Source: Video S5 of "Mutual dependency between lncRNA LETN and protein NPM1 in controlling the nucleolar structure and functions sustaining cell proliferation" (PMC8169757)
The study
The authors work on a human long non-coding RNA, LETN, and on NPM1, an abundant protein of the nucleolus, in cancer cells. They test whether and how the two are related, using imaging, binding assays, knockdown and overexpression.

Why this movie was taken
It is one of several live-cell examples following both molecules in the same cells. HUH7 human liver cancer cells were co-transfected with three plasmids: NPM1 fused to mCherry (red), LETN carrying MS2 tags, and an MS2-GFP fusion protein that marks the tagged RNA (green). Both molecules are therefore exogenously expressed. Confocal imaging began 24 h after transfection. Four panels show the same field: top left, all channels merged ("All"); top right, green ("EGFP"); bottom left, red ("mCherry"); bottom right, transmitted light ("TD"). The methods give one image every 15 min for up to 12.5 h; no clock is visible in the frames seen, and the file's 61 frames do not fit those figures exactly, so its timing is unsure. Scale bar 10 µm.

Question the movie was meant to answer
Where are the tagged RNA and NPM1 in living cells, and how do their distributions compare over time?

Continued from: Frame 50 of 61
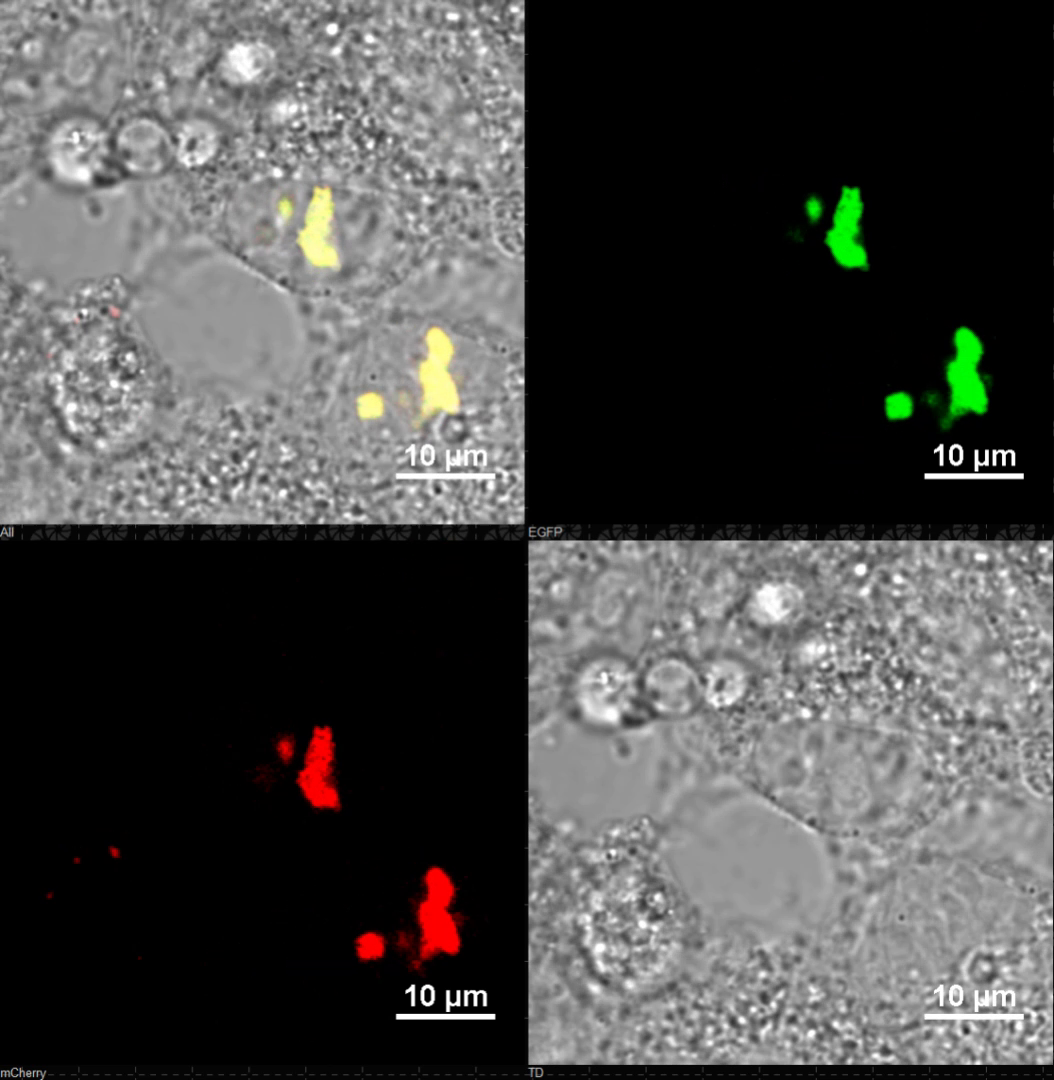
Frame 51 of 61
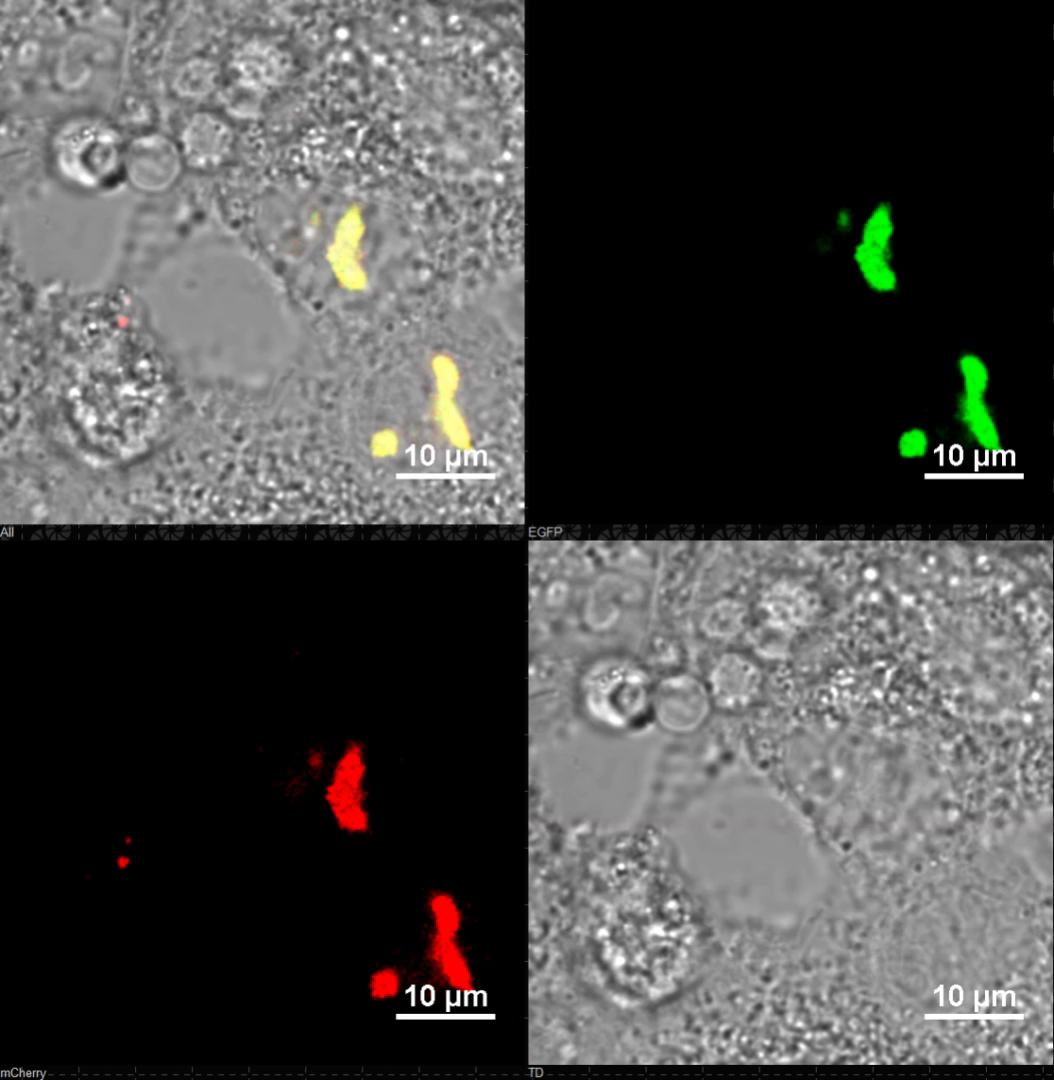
Both daughters carry their nuclei away from the gap, and their nucleoli travel as sets. The upper daughter's pair shifts about 3.5 µm and the lower daughter's about 3-4 µm. The granular cell and its mCherry specks move the same way by about 1-2 µm, whereas cells at the far edge of the field hardly move, so stage drift cannot explain it. The gap does not clearly widen, so this looks like a local shift of the sheet with extra nuclear displacement, probably from cytoskeletal pulling in cells that still hold that edge.

The lower daughter's branched nucleolus appears slimmer and loses its side arm, and the upper daughter's small nucleolus shrinks and dims, each in both NPM1-mCherry and MS2-GFP. The upper daughter's nuclear outline and free edge blur at the same time, so a focal change or nuclear tilt is likelier than real loss of material. Spacing within each nucleus is nearly unchanged, and no bodies fuse.

The granular cell looks rounder, and the bleb-like bodies rearrange again, which fits loosely attached blebs or fragments. The interphase neighbour shows no recovery of either marker.

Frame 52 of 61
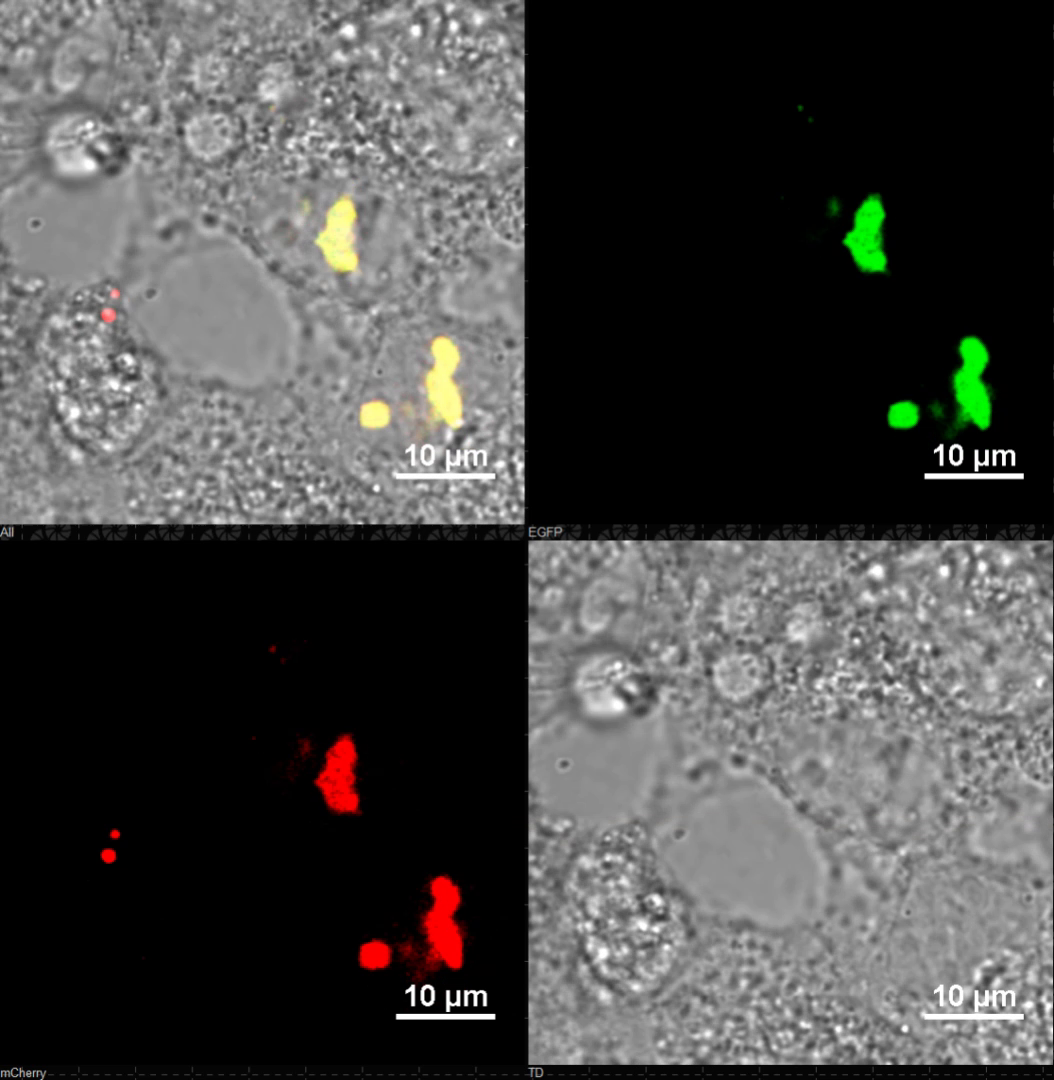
Both daughters' nuclei move back toward where they were: the lower daughter's rounder nucleolus returns about 3 of the 4 µm it had just travelled, the branched one about 1.5-2 µm and the upper pair about 1.6 µm, and the granular cell also recoils about 1.7 µm. The previous shift was therefore a brief excursion, as expected if cells linked under tension are pulled and then relax, and not sustained migration. The lower nucleus probably tilts slightly as it returns: between its two nucleoli the weak side arm or satellite reappears in NPM1-mCherry and MS2-GFP together, supporting the earlier view that its loss was optical.

In the upper daughter, the elongated nucleolus shortens by about 1 µm and its small partner fades in both markers. A change of section explains this more simply than relaxation or disassembly.

The granular cell's mCherry specks become larger and rounder, still without MS2-GFP. Lysosome-like compartments remain plausible. Tiny specks carrying both markers appear in granular material beyond the upper daughter, too faint to identify as nucleoli. One of the paired bleb-like bodies disappears, consistent with loose attachment.

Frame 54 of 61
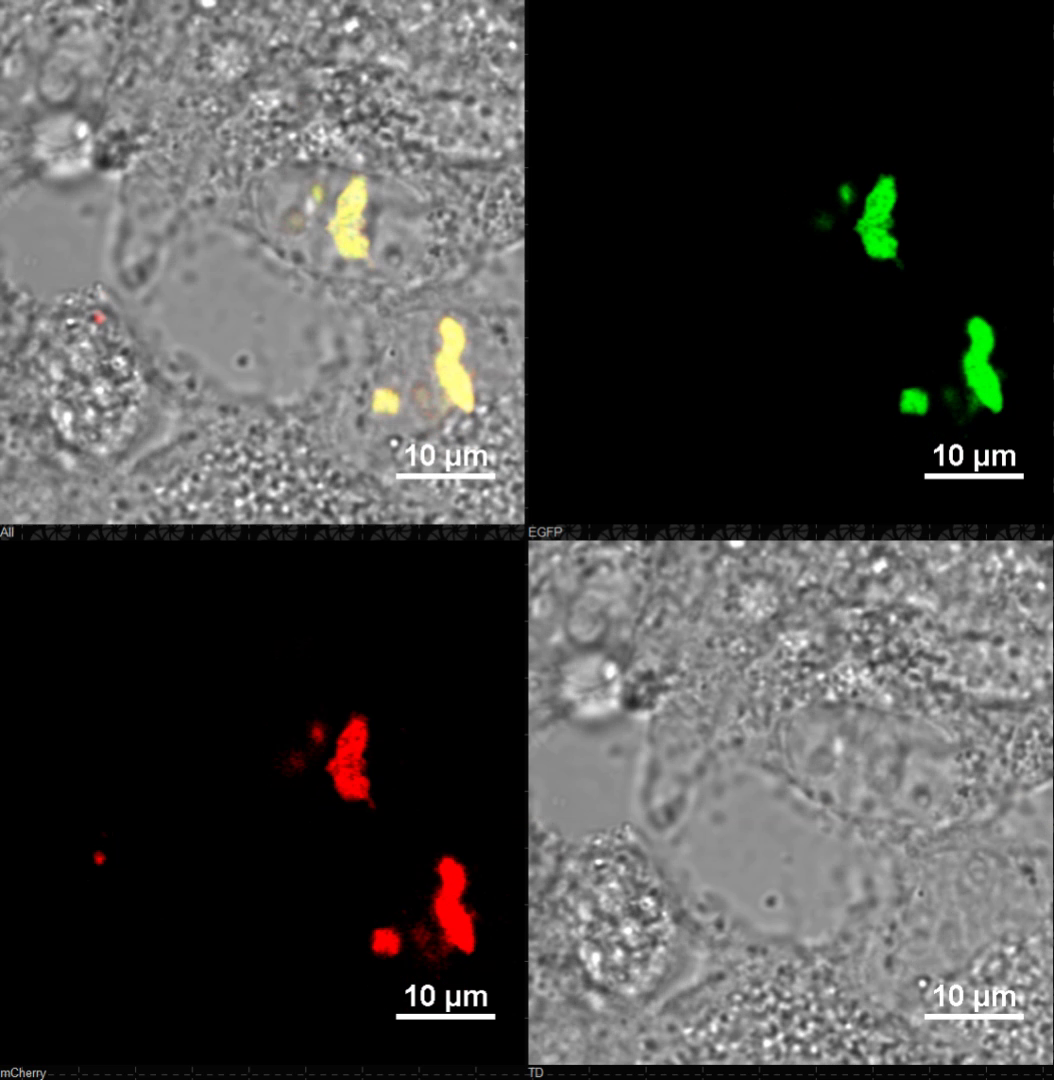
The upper daughter's nucleus comes more fully into the optical section, and the nucleolar material that seemed lost returns. Its oval outline sharpens, the small nucleolus brightens in NPM1-mCherry and MS2-GFP together, a faint third body appears, and the elongated nucleolus regains its earlier length. Its shortening was therefore probably optical and not relaxation. A thin tail carrying both markers now projects from its end, possibly nucleolar material drawn along chromatin. Tiny pits poor in both markers show within it, possibly inner regions, though noise could contribute.

The lower daughter's rounder nucleolus shrinks slightly in both markers. Its faint satellite now lies at a rounded, dense outline in transmitted light, supporting a real, weakly labelled nucleolus. Both daughters' sets shift about 2 µm in the same direction, continuing their return, without fusing.

At the monolayer opening, a cell pushes a smooth-edged lobe about 5 µm wide between the two gaps, probably a protrusion or bleb beginning to reoccupy free substrate; refocusing may exaggerate it. The main gap has nearly stopped growing. The granular cell keeps one mCherry speck, and most bleb-like bodies disappear, possibly by leaving focus.

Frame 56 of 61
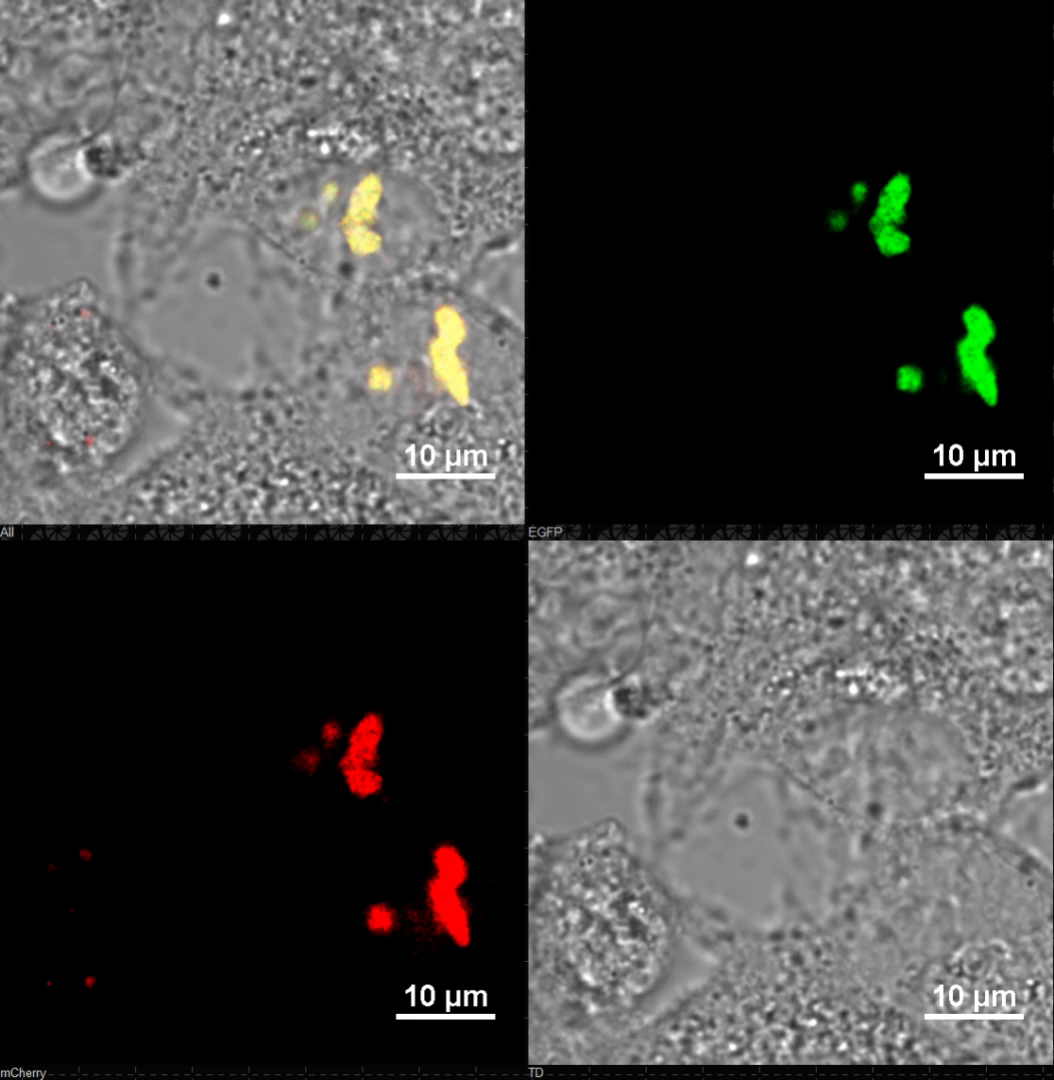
The upper daughter brings two small nucleoli more clearly into the section. The faint third body strengthens in NPM1-mCherry and MS2-GFP together, and all three bodies shift about 1.5 µm with their spacing kept, so a modest nuclear movement or tilt is likelier than new assembly. The elongated nucleolus now shows a notch that sets off a lower lobe in both markers. This could be a trace of incomplete fusion, though another optical section could also reveal it; the lobes remain joined, so it is not division.

The lower daughter's rounder nucleolus moves about 2.4 µm, the branched one only about 1 µm, and the satellite between them fades. Slight nuclear rotation or tilt fits this.

The lobe between the gaps loses its rounded tip and becomes a narrow bridge reaching the granular cell, which favours a spreading protrusion over a transient bleb. The main gap shrinks modestly, probably as bordering cells begin to respread, although focus softens its edge. The granular cell's mCherry speck dims and several weak ones appear, without MS2-GFP, consistent with mobile lysosome-like compartments.

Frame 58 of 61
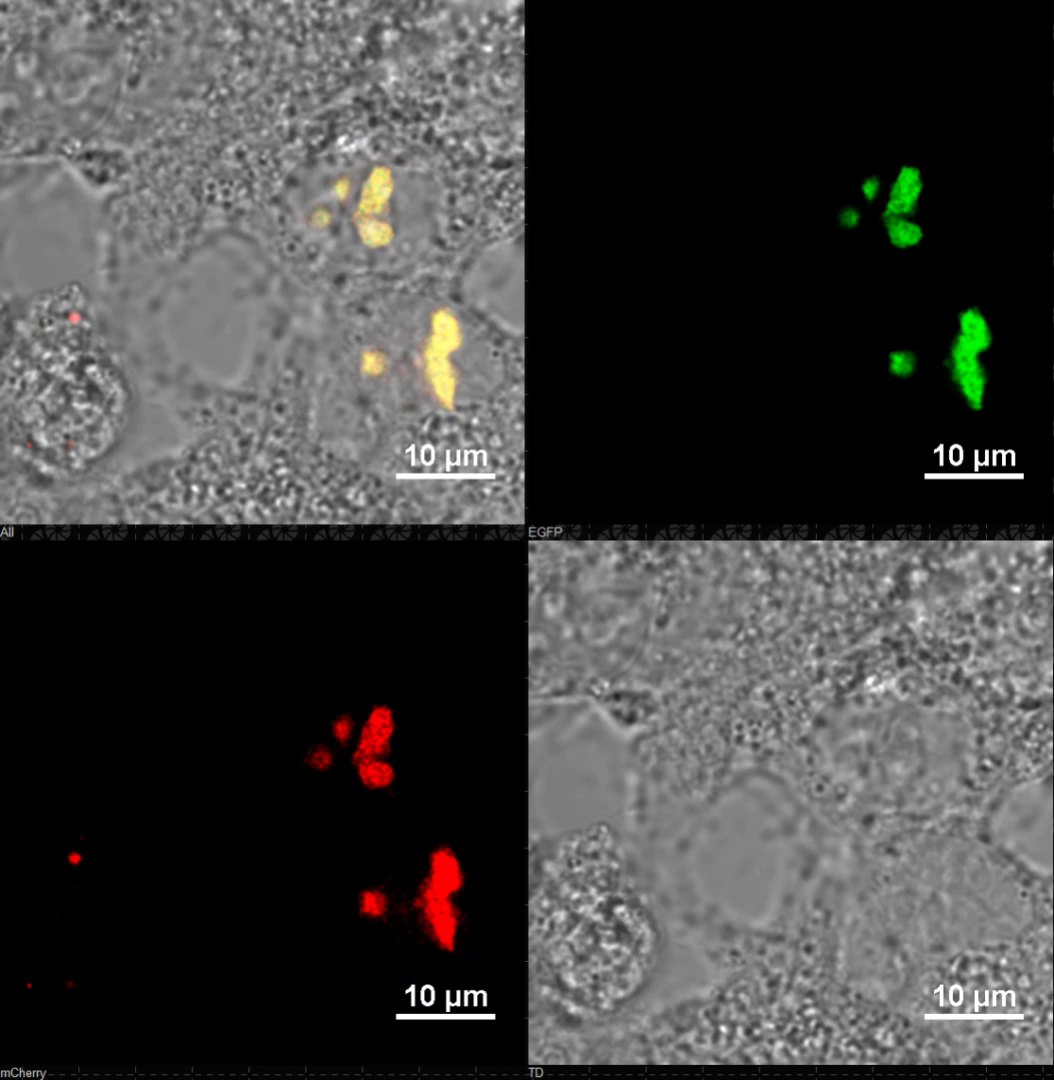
The cells bordering the main gap continue to respread over free substrate, supporting the earlier protrusion reading. The gap narrows from roughly 14 to 10 µm, and granule-bearing cytoplasm now broadens the bridge separating it from the older gap. Actin-driven spreading probably powers this, although focus blurs the edge. At the older gap, the round bleb-like body disappears by frame 58 while the dense clump beside it stays, as expected if it was only loosely attached.

In the upper daughter, the elongated nucleolus's notch deepens into a cleft in NPM1-mCherry and MS2-GFP, with the lobes still touching at one side. Incomplete fusion revealed by a changing section remains likelier than division. Its outlying bodies strengthen together and one shows a paler centre, while dimmer MS2-GFP makes mottling visible.

The lower daughter's rounder nucleolus shifts about 1.5-2 µm, and the branched one's outline roughens, both probably from nuclear tilt. The granular cell's upper mCherry speck brightens, still without MS2-GFP.

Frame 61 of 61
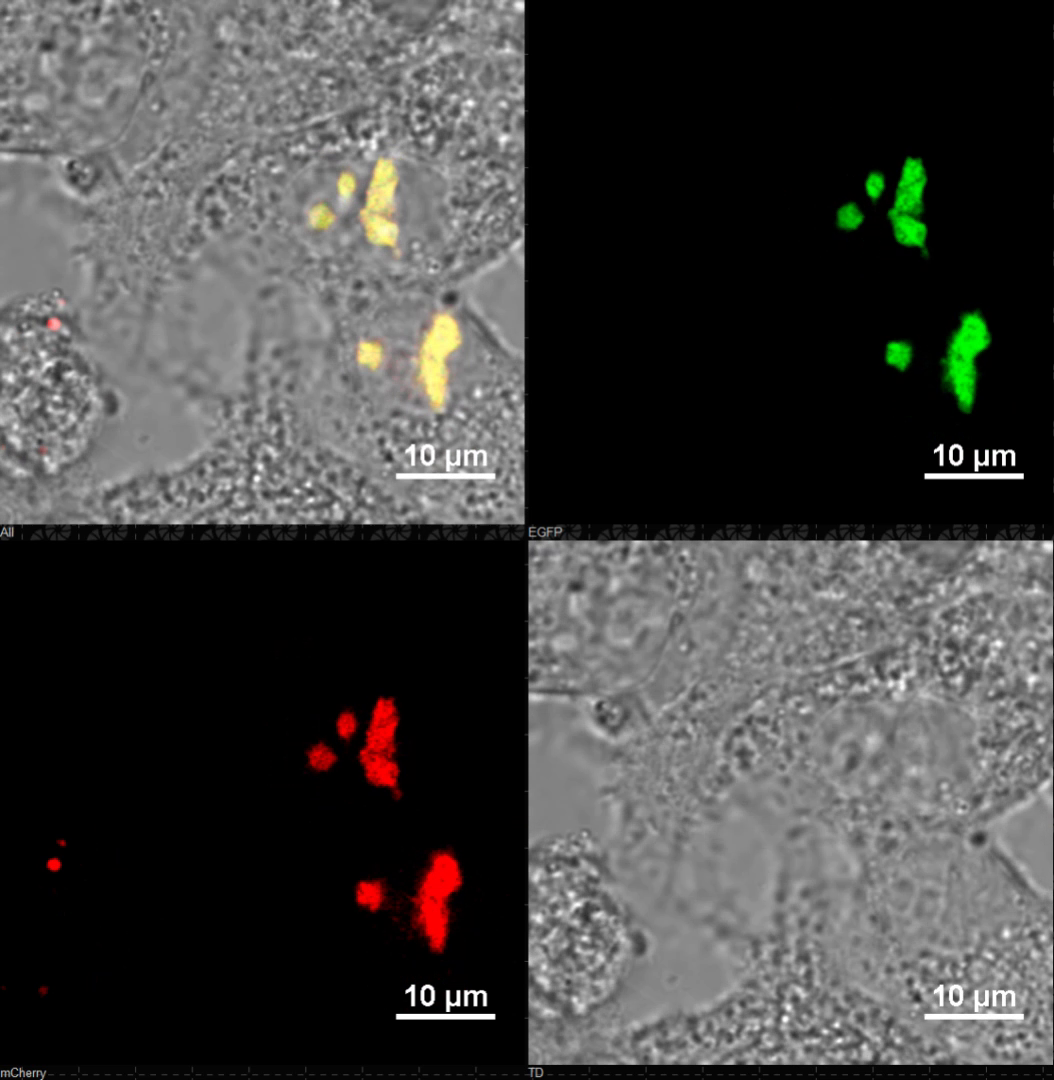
The upper daughter's elongated nucleolus stays one connected body. Its cleft narrows from frame 59 until the lobes adjoin broadly, leaving a thin MS2-GFP seam at the end. This argues against division and fits a changing section through joined lobes, though continued coalescence is possible. The short tail at its lower end, carrying both markers, is visible again by frame 60, and the two outlying nucleoli brighten together without fusing, so nuclear tilt or refocusing probably contributes. The lower daughter's two main bodies keep their spacing.

A cell bordering the main gap extends a tapered, granule-bearing protrusion with fine fibres across it, and cytoplasm now veils much of the opening, consistent with actin-driven respreading. The granular cell shifts about 2 µm away with its mCherry specks, still without MS2-GFP, widening the clear space beside it.

Overall, tagged LETN's reporter and NPM1 share nucleoli before mitosis, leave and return together, and remain together in G1, although MS2-GFP builds up ahead of NPM1 early in G1. That shows matched localisation, not binding or dependence.

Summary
Nucleoli are condensates that form around active rRNA genes. NPM1 helps organise their outer layer, where ribosomal subunits mature (known from other work, PMC4786410). Times are frame numbers; at the stated 15 min interval, four frames would be about an hour, but the file's timing is unsure.

In frames 1-3 the central interphase cell holds NPM1-mCherry and the LETN reporter, MS2-GFP, together in its nucleoli. In frame 6 both spill as a haze through the nucleus; by frame 7 both are nearly gone as the cell enters mitosis, and it has divided by frame 12. Both reappear faintly in the two daughters at frames 16-17 as G1 nucleoli form, grow and apparently coalesce. The signals level off by about frame 38 in the upper daughter and the mid-40s in the lower. Resumed rRNA transcription probably drives this. Later changes in the daughters mostly fit nuclear movement or focus.

The neighbour's nucleoli fade from view around frame 42, more likely by leaving the section than by mitosis. Meanwhile the monolayer opens beside the daughters from frame 43, and bordering cells partly respread after frame 54.

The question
In living interphase cells, both reporters are concentrated in the same nucleoli, with little detectable signal elsewhere (frames 1, 29, 44, 51 and 61). Over time they leave together on mitotic entry (frames 5-7), are nearly undetectable around division (frames 8-15), return together (frames 16-23) and remain together to the end. Their amounts are not locked together: MS2-GFP builds up faster than NPM1 early in G1.

The movie answers clearly for reporter location and for the broad timing. It answers only partly for the RNA itself: no MS2-GFP-only control is shown, both molecules are overexpressed, and only one cell divides. Sampling hides which arrives first, and near-saturation hides fine layering. Binding and dependence are not tested.

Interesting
1. The daughters' large nucleoli stay elongated from frame 29 to 61, whereas the neighbour's two-lobed body rounds by frame 23. Chromatin tethering, which slows nucleolar coalescence in simulations (PMC8613291), or stiffening by overexpressed RNA or NPM1, could slow relaxation. The shape is clear; the cause is a guess. Test with FRAP, labelled rDNA and z-stacks across expression levels.

2. The displayed ratio of MS2-GFP to NPM1 rises to 1.7-1.9 in both daughters around frame 26, falls to about 1 by frame 37 and to about 0.8 at the end; the mother held 0.8-0.9. The rise precedes clipping and the fall also shows in unclipped areas, while the ratio stays near 0.6-0.8 in two other movies of the study whose labelled cells were not seen to divide, so bleaching or saturation alone is unlikely. The RNA reporter may reload or be made faster, or NPM1 synthesis may lag. The change is clear in one division; the cause is open. Test with unsaturated, faster imaging, an untagged-RNA control, and photoconvertible NPM1 to separate recycled from new protein.

3. The compact granular cell carries mobile mCherry specks without MS2-GFP (frames 48-61). They could be lysosomes holding degradation-resistant mCherry, from its own expression or engulfed debris, or autofluorescence. The specks are clear; their identity is unsure. Test with LysoTracker, spectral imaging, untransfected controls and a death marker.

